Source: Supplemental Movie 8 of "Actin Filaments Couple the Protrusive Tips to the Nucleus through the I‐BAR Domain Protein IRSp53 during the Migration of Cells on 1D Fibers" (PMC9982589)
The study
The authors grow human U251 glioblastoma cells on single suspended polystyrene fibers (about 135 or 500 nm wide, fibronectin-coated) or on flat surfaces. They test what IRSp53, an I-BAR domain protein linking the plasma membrane to actin, does in protrusion, force and migration, using CRISPR knockout cells.

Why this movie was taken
It belongs to a set (Movies 7-12) imaging actin in knockout cells expressing either GFP alone or GFP-IRSp53, on 135 nm fiber, 500 nm fiber or glass. The printed label says this one is U251 IRSp53-KO + GFP-IRSp53 (IRSp53 put back) on a 135 nm fiber. Single panel: 3D lattice light-sheet view in a box with grid. Colour is a heat map of Halo-tagged actin, sparsely labelled with TMR (dark/purple low, white high); GFP is not evidently shown. A black dashed line in the first frame is unlabelled; it may mark the fiber, but this is unsure. The printed clock runs 0 to 1 min 39 s, apparently about 1 s per frame. Scale bar 5 µm.

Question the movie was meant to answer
How does the actin signal near the cell's leading edge move over time in this cell, if at all?

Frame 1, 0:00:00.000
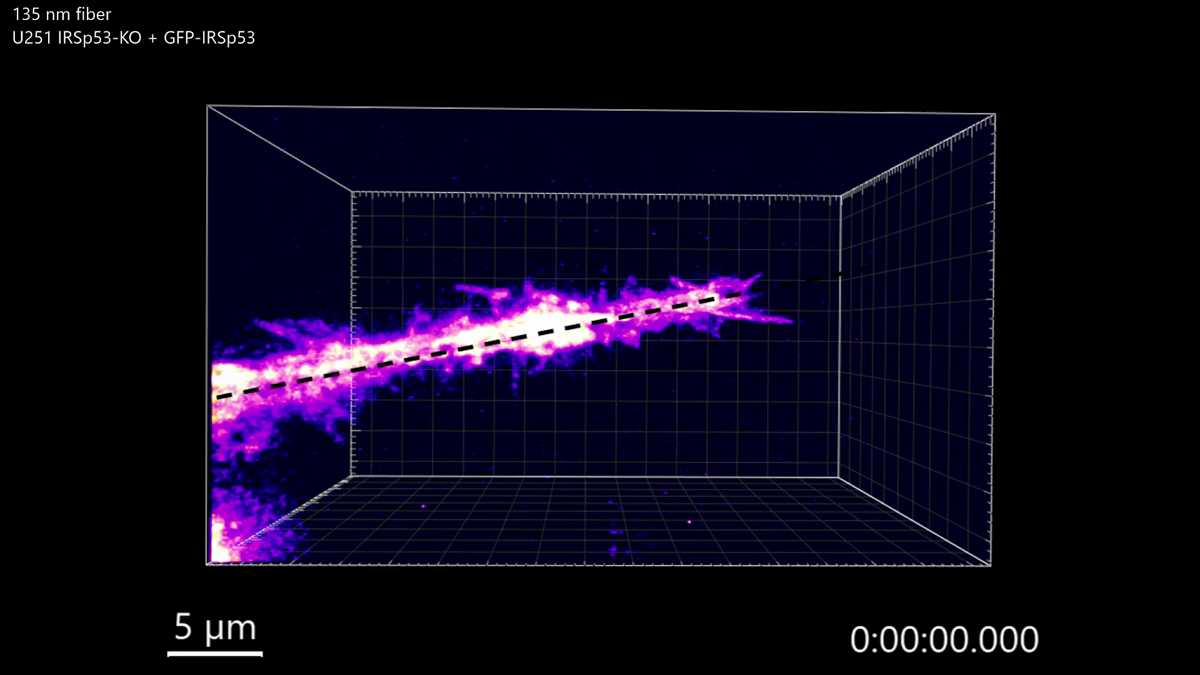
A glioblastoma cell has extended a long, narrow actin-rich protrusion, probably along the suspended 135 nm fiber if the dashed line marks it. About 30 µm lies within the imaged volume, and the cell body presumably lies beyond its thick end. In migrating cells generally, actin polymerises against the leading membrane while myosin contraction and membrane resistance drive the network rearward. Adhesions, here to fibronectin, can couple that flow to the substrate, turning it into traction and advance. IRSp53 binds curved membrane through its I-BAR domain and recruits actin regulators such as VASP, Eps8 and WAVE through its SH3 domain. Here it has been restored to knockout cells, so the movie asks whether actin behind the tip flows, and how, when that link is present.

At this moment, Halo-actin is densest in an elongated swelling several micrometres behind the tip, perhaps a bundled or contractile region, or simply thicker cytoplasm. Ahead of it the protrusion thins and holds less actin, then ends in a brighter tip that splays into fine, filopodium-like spikes. Shorter spikes line the flanks. The protrusion is thus already built and polarised, but one frame cannot show whether its actin is moving or its tip is advancing.

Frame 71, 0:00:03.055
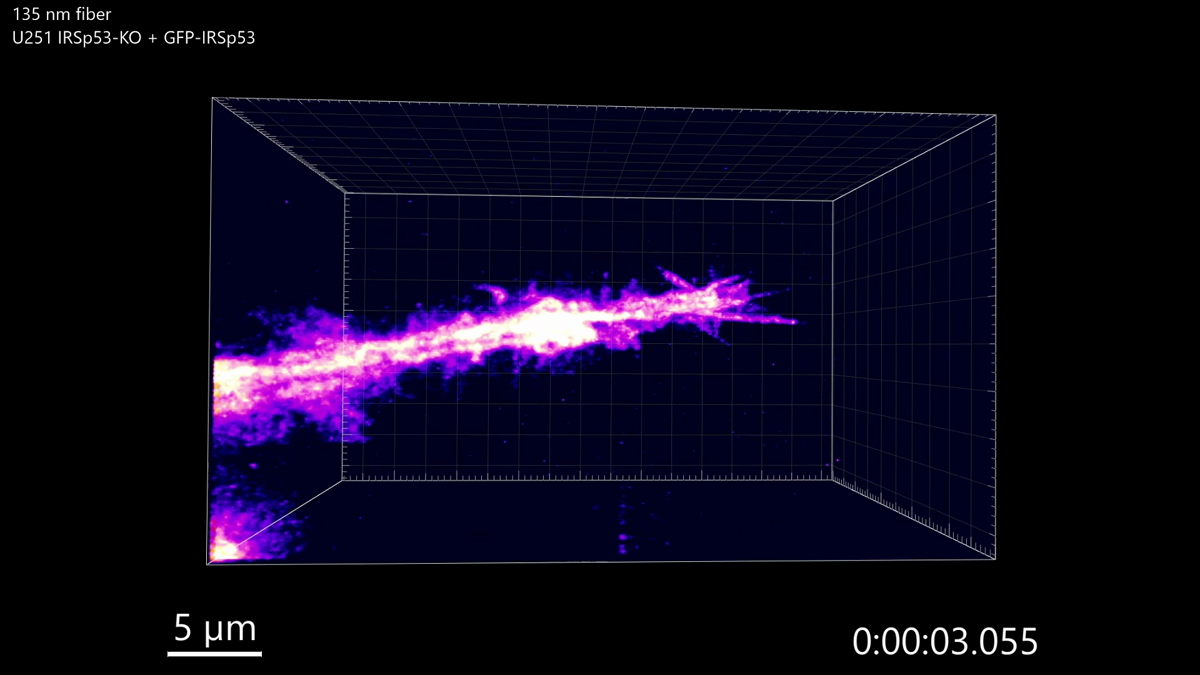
Over these three seconds the protrusion holds its overall architecture: the dense actin swelling, the thinner segment ahead of it and the splayed tip all persist, with the longest tip spike reaching about as far as before. Retrograde flow in other cells typically runs at tens of nanometres per second, so actin here might have moved only a fraction of a micrometre. The viewpoint has also rotated, which could hide a shift that small, so flow is neither shown nor excluded.

With the dashed line gone, a narrow actin-dense strand is visible along the protrusion's axis, through the swelling and some way toward the tip. The thinner segment is therefore less actin-poor at its core than I suggested. The strand is probably bundled filaments aligned with the fiber. A flank spike behind the swelling now looks hooked and other fine spikes look different, perhaps from bending or actin turnover, but the rotation could also explain this.

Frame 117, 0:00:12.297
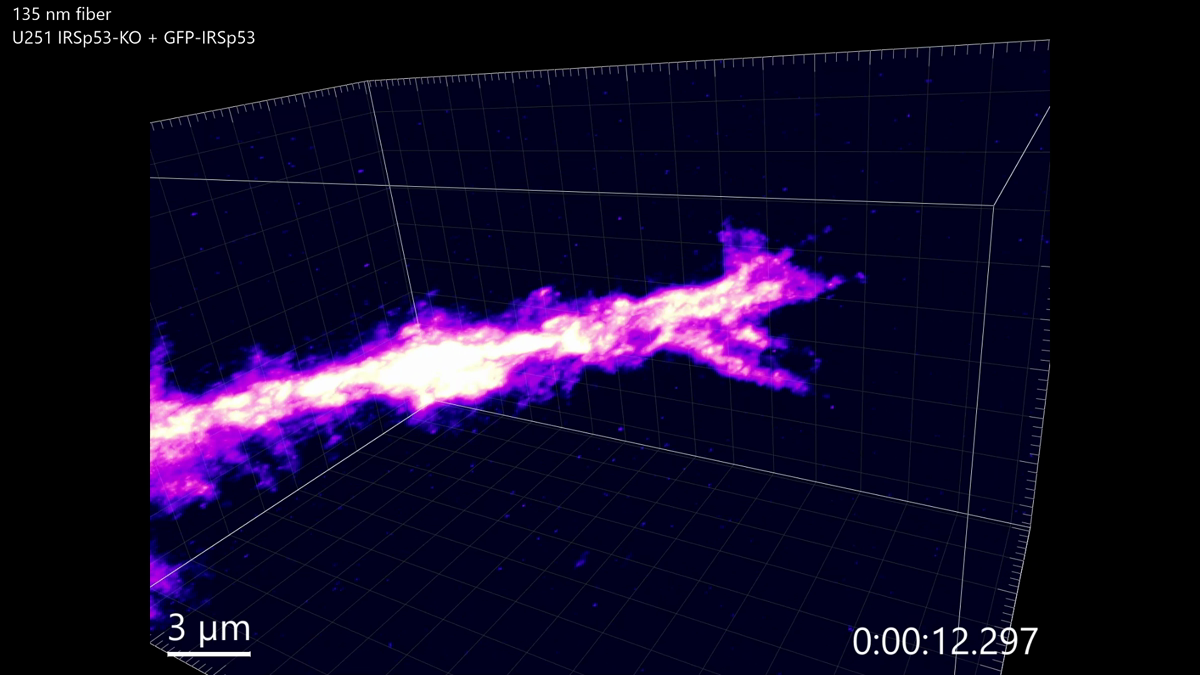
The protrusion keeps its polarised actin architecture over these nine seconds: the dense swelling still sits well behind a branched tip, with the axial strand running through it. Their separation is similar within the uncertainty of a turning, magnified view, so the swelling has not streamed rearward by micrometres. Slower flow of tens of nanometres per second would move actin only a few tenths of a micrometre, which this view cannot resolve.

The tip now reads as a three-dimensional fork, with a thicker, ragged branch and a thinner one diverging from the shared core. Branches pointing in different directions suggest the front is sampling the space around the fiber as well as extending along it. IRSp53 at curved membrane could support such protrusions, though its position is not shown here. The hooked flank spike is no longer distinct; it may have folded against the protrusion or turned over, but much of its change occurred as the view rotated.

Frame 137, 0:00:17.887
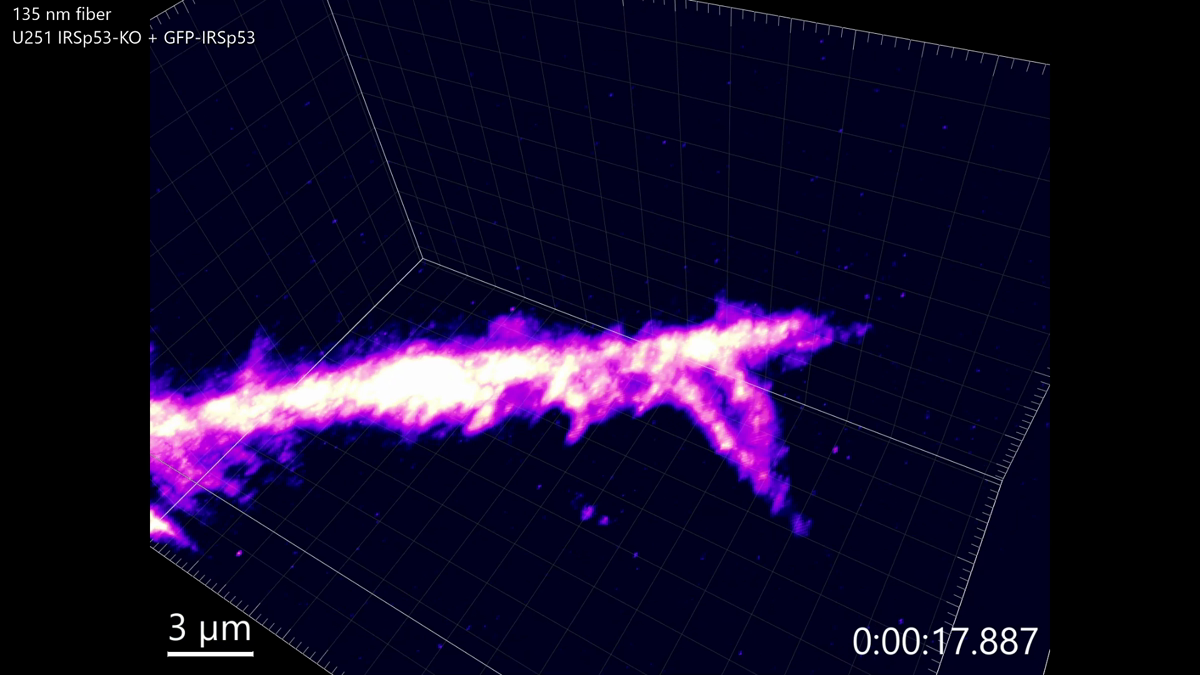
The restored cell keeps its forked front over these five and a half seconds, and the turning view reveals how the side branch is built. It is not the single thin branch I described: two actin-rich ribs leave the shared core, enclose a dimmer gap and converge toward a tapered end. This probably reflects bundled or folded actin at the edges of a small membrane fin, with sparser actin between them, though two neighbouring spikes leaning together could look similar.

The branch appears to lengthen by well over a micrometre, but that would require roughly 0.3 µm/s, fast for actin-driven extension. Because the apparent growth follows the rotation, most of it is probably a branch already present coming into side view. The faint actin beyond its end may be real tip activity, but this is unsure. The swelling and the forward branch keep about the same spacing, so directed actin flow is still not demonstrated.

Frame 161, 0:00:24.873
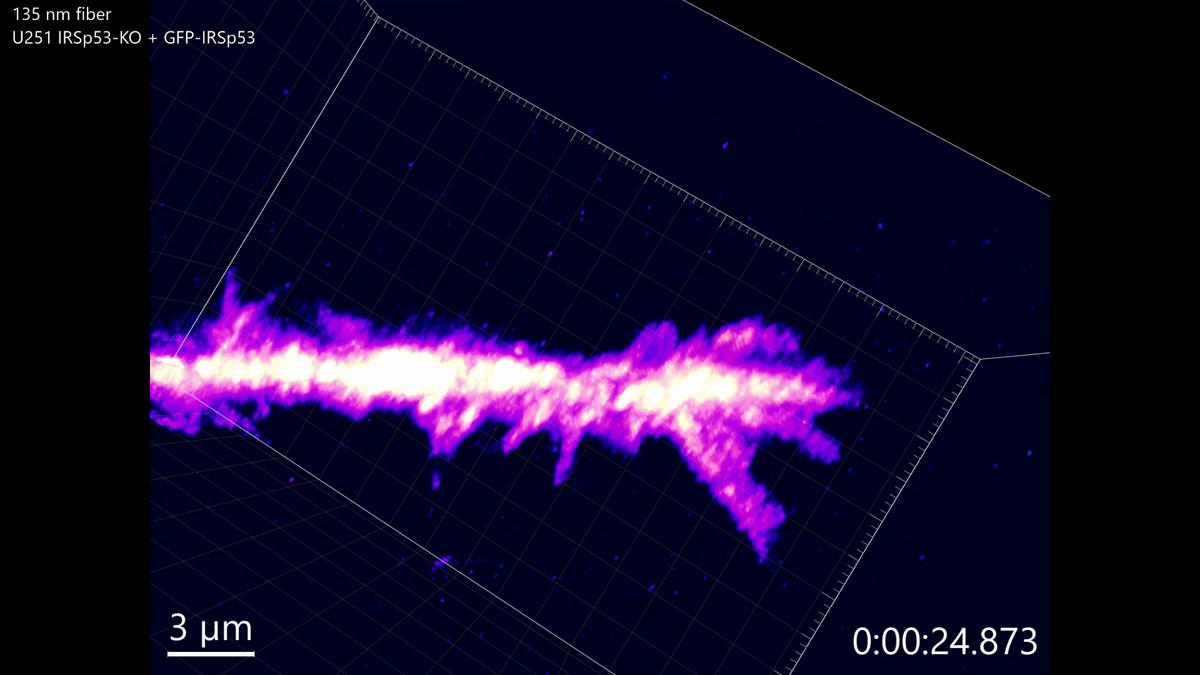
The restored cell keeps its long protrusion and branched front over these seven seconds, while its finest spikes may be changing within a second or two. One spike beneath the dense swelling reaches about 2 µm by 23.5 s. By 24.9 s its middle has faded, leaving a separate actin spot near where its end was. Filament loss or bending could do this, but sparse labelling could also leave a gap in a thin, intact spike. Its earlier lengthening accompanied the turning view, so growth is less certain.

The side branch now looks filled between its two ribs, which fits a fin seen at another angle, though new actin there is possible. It has not continued to lengthen, supporting the view that its earlier growth was mostly rotation. The front also shows lobes on several sides of its core. Swelling and front remain about 10 µm apart, so the bulk actin has not shifted by micrometres; slower retrograde flow remains unresolved.

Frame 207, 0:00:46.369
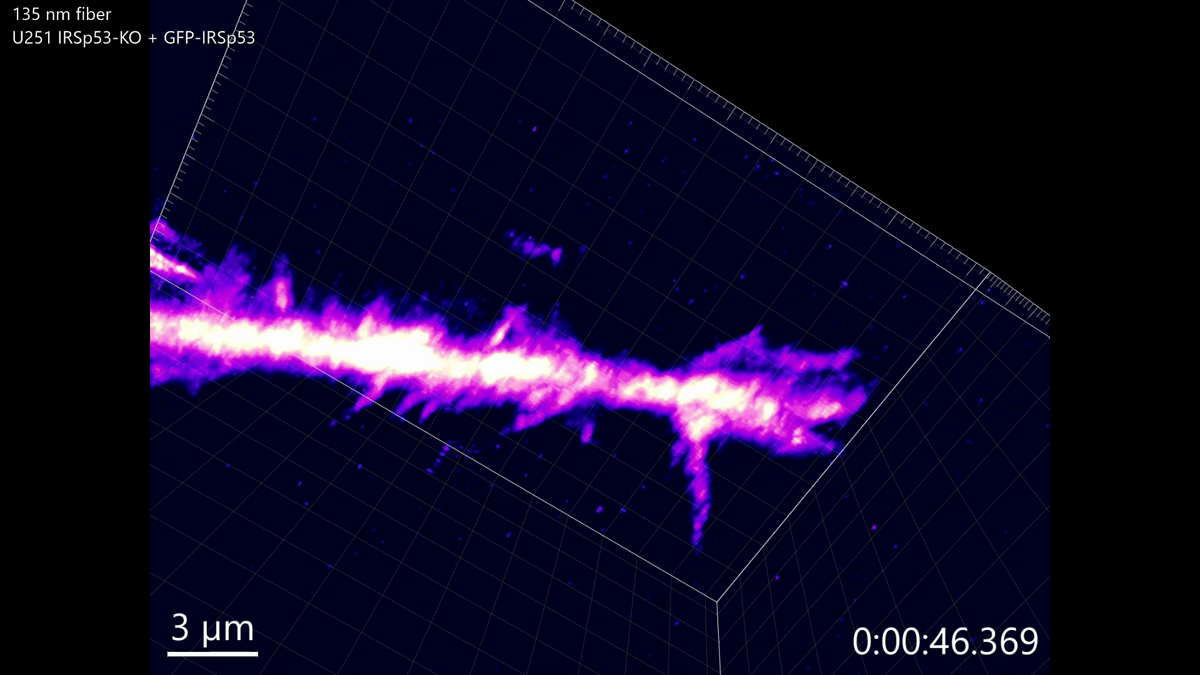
The restored cell is now clearly remodelling its front: after about 37 s the view barely turns, so these changes are largely real. The broad side fin narrows to a single thin spike about 5 µm long by 37 s, a change too large for the small remaining turn to explain easily. The sparser actin between its ribs has probably been lost or drawn into one bundle. After 40 s the spike shortens by about 1 µm, perhaps by depolymerising, withdrawing or bending. Meanwhile, the oblique front lobe swings toward the axis and a neighbouring fringe reaches forward, yet the foremost tip hardly advances: probing without net extension.

A small actin fragment emerges beside another flank spike as the view turns and then dims. No connection to the spike is visible, and the two may only overlap along the line of sight, so it need not have been shed by this protrusion.

The swelling and the side spike's root stay nearly fixed, arguing against fast rearward transport there, though filaments could still flow past both.

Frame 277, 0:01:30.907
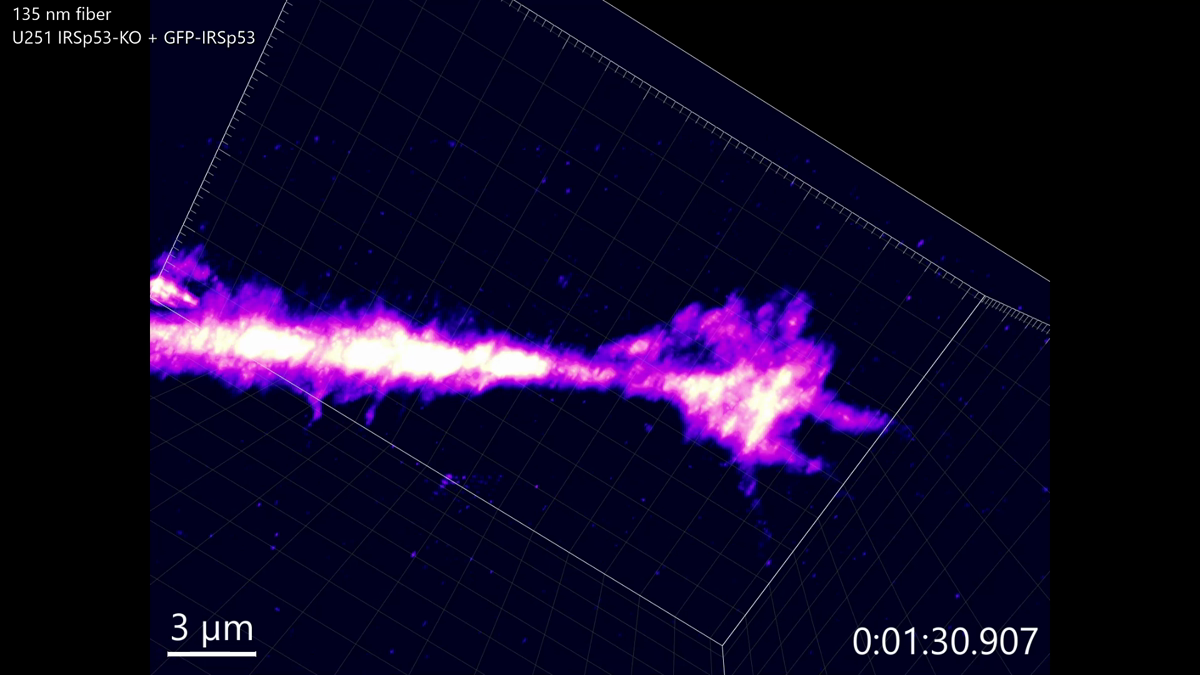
The restored cell pushes its tip out and then draws it back, while its front changes from spikes to a sheet-like fan. The side spike shrinks over the first 13 s as a forward spike reaches about 2 µm farther. By 75 s the tip has gained about 3 µm, averaging 0.1 µm/s, plausible for actin assembly; it then loses about 2 µm by 91 s. From 69 s a fin widens near the old spike's root, reaches about 2 µm farther sideways by 81 s, then withdraws as a ruffle rises on the opposite side. Branched, probably Arp2/3-driven actin could build both, and IRSp53 can link membrane to it; folding could contribute. Similar ruffles coil around suspended fibers in myoblasts (PMC10497540), but no continuous sweep can be followed here.

The neck loses most of its actin by about 78 s, then partly refills. Fine actin features at the front of the trunk drift slowly rearward while the fan's base stays put, so the neck may be being drawn out. From about 70 s the fan's broad front edge, with actin just behind it, also moves rearward at roughly 60 nm/s, although its densest actin shifts outward from the base. The nearly steady view thus shows net rearward motion at the front, through network flow, retraction or folding.

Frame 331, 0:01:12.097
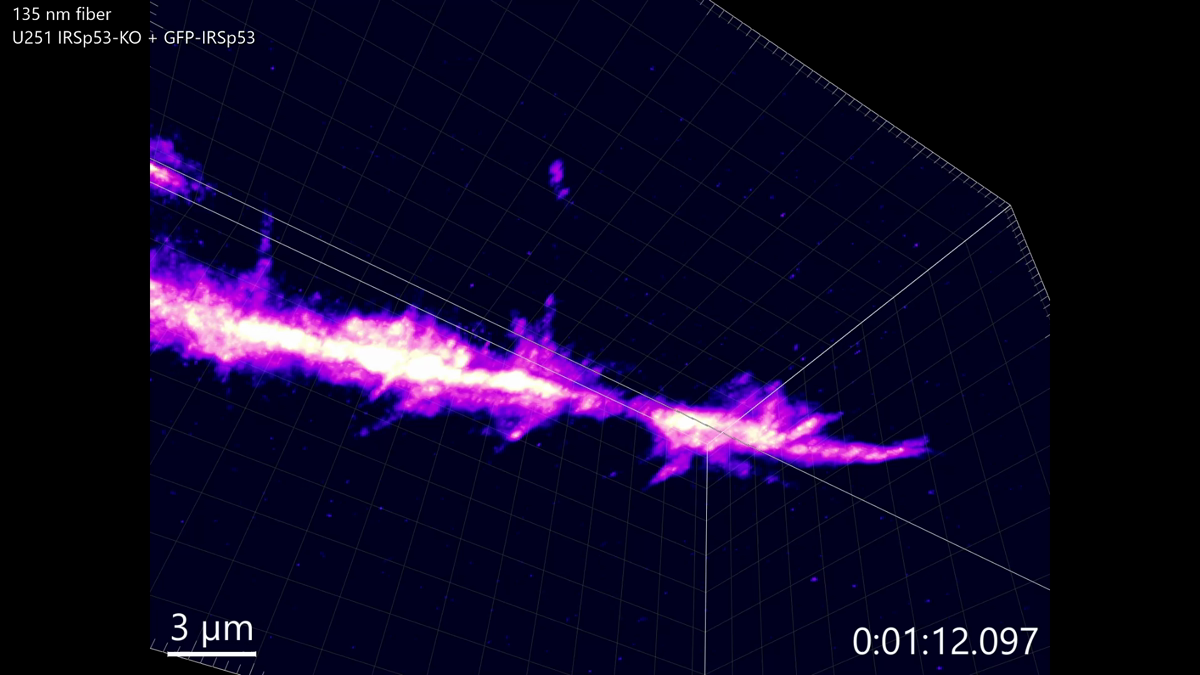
The restored cell does not dismantle its fan here: the clock turns back after about 1 min 38 s, so this is a replay in reverse from a turning viewpoint. The only new biology comes before that. Between 91 and 97 s, with little rotation, the ruffle opposite the side fin rises almost 1 µm farther around dim, sparsely filled patches, while the fin itself hardly grows. This is probably local actin assembly with some unfolding of existing membrane. The ragged forward spike straightens, swings and loses another 0.7 µm or so, which returns the tip to its 46 s position. The fan's dense actin and its front edge both shift rearward by a similar amount. Two short flank spikes below the swelling are also lost.

Read in clock order, the replay shows from another angle a longer forward spike at 72 s shortening by 91 s. Fine actin in the outer fan and at the trunk's front again drifts rearward, at roughly 30 to 40 nm/s, while the fan's base stays put. The view now turns differently, so the drift is probably real, though whole-front retraction would look similar. The separate actin fragment moves out to about 7 µm from the protrusion as the view turns. It therefore lies at another depth and was probably not shed from the flank spike.

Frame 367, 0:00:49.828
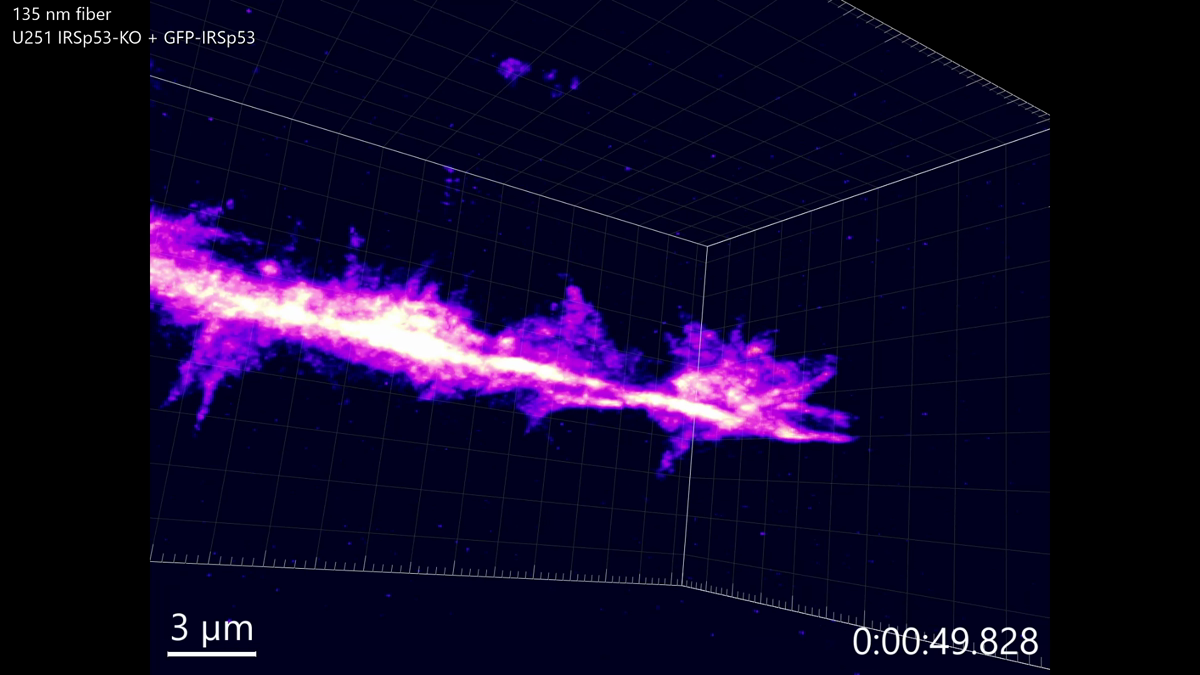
The restored cell here reveals how its sheet-like front was built: the clock still runs backward, so this is another replay, read below in clock order from 50 to 72 s. Seen from this side, the front is already a broad, thin fan with a ragged fringe at 50 s. My earlier account of a switch from spikes to sheet was therefore partly an effect of viewpoint.

Stiffer ribs within the fan, probably actin bundles in a branched mesh, point mostly forward at 59 to 63 s. By 66 s two stand out sideways as fingers about 3 µm long, one remains prominent at 69 s, and by 72 s only short lobes are left. This resembles a ruffle lifting and folding back, though the turning view exaggerates it. Meanwhile the forward spike gains about 2 µm, supporting the extension noted before.

The fin behind the neck narrows. Fine actin at the front of the trunk, around that fin, drifts rearward at about 30 nm/s while the fan's base does not, which fits the neck being drawn out. The outer fan shows no such drift yet, as its tip is still extending. Any rearward flow is thus regional at this stage rather than a stream from tip to trunk.

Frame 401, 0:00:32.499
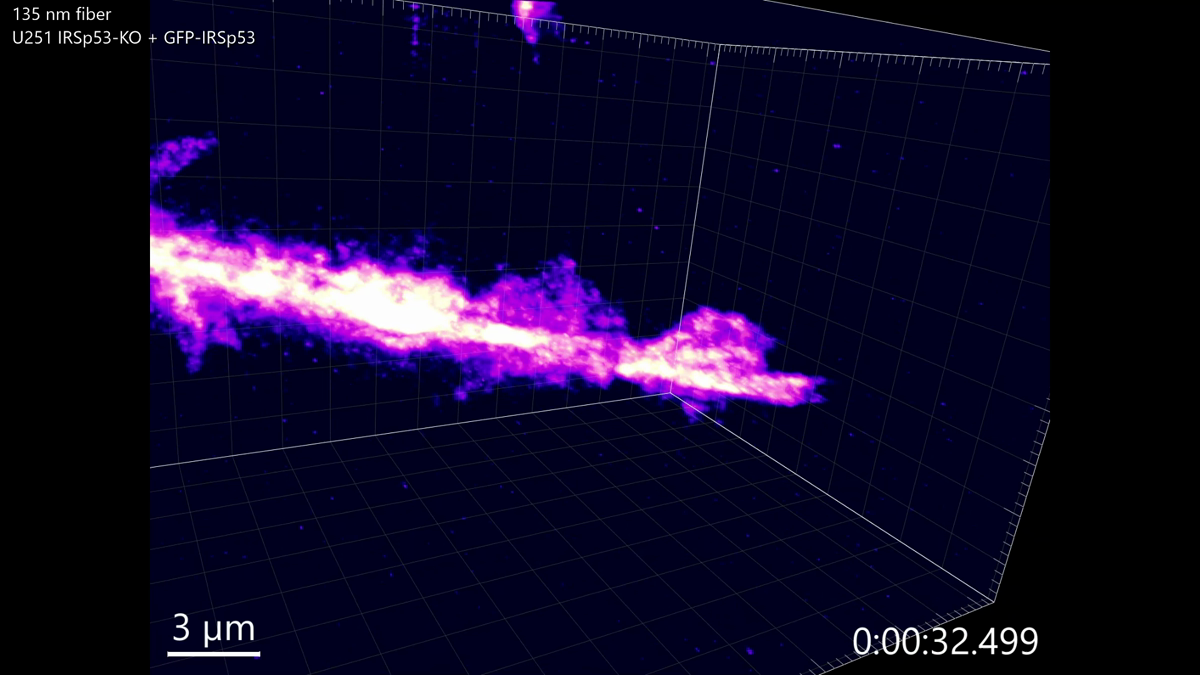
The restored cell was roughening a compact front into the spiky fan of 50 s. The clock is still running backward, so I read these frames in clock order from 32 to 50 s. At 32 to 37 s the forward lobe is rounded and fairly smooth-edged. From 40 s its margin breaks into short fingers, and by 50 s several spikes point forward. Probably a branched actin sheet is giving rise to bundled filaments, a transition IRSp53 could support through partners such as Eps8 or VASP, though its location is not shown.

A flank projection beneath the lobe appears to sharpen from a stub into a spike about 2 µm long. It is probably the long side spike seen before, which was shortening at these times, so its apparent growth is likely rotation.

The tip gains about 1 µm relative to the neck between 40 and 50 s, partly by real extension.

Behind the neck, a thin spike stands on a broad, sparsely filled base at 37 to 43 s. The earlier side fin was rooted just ahead of the neck, so this is probably a separate structure. The swelling and neck keep their spacing within the uncertainty of the turning view; rearward flow cannot be judged here.

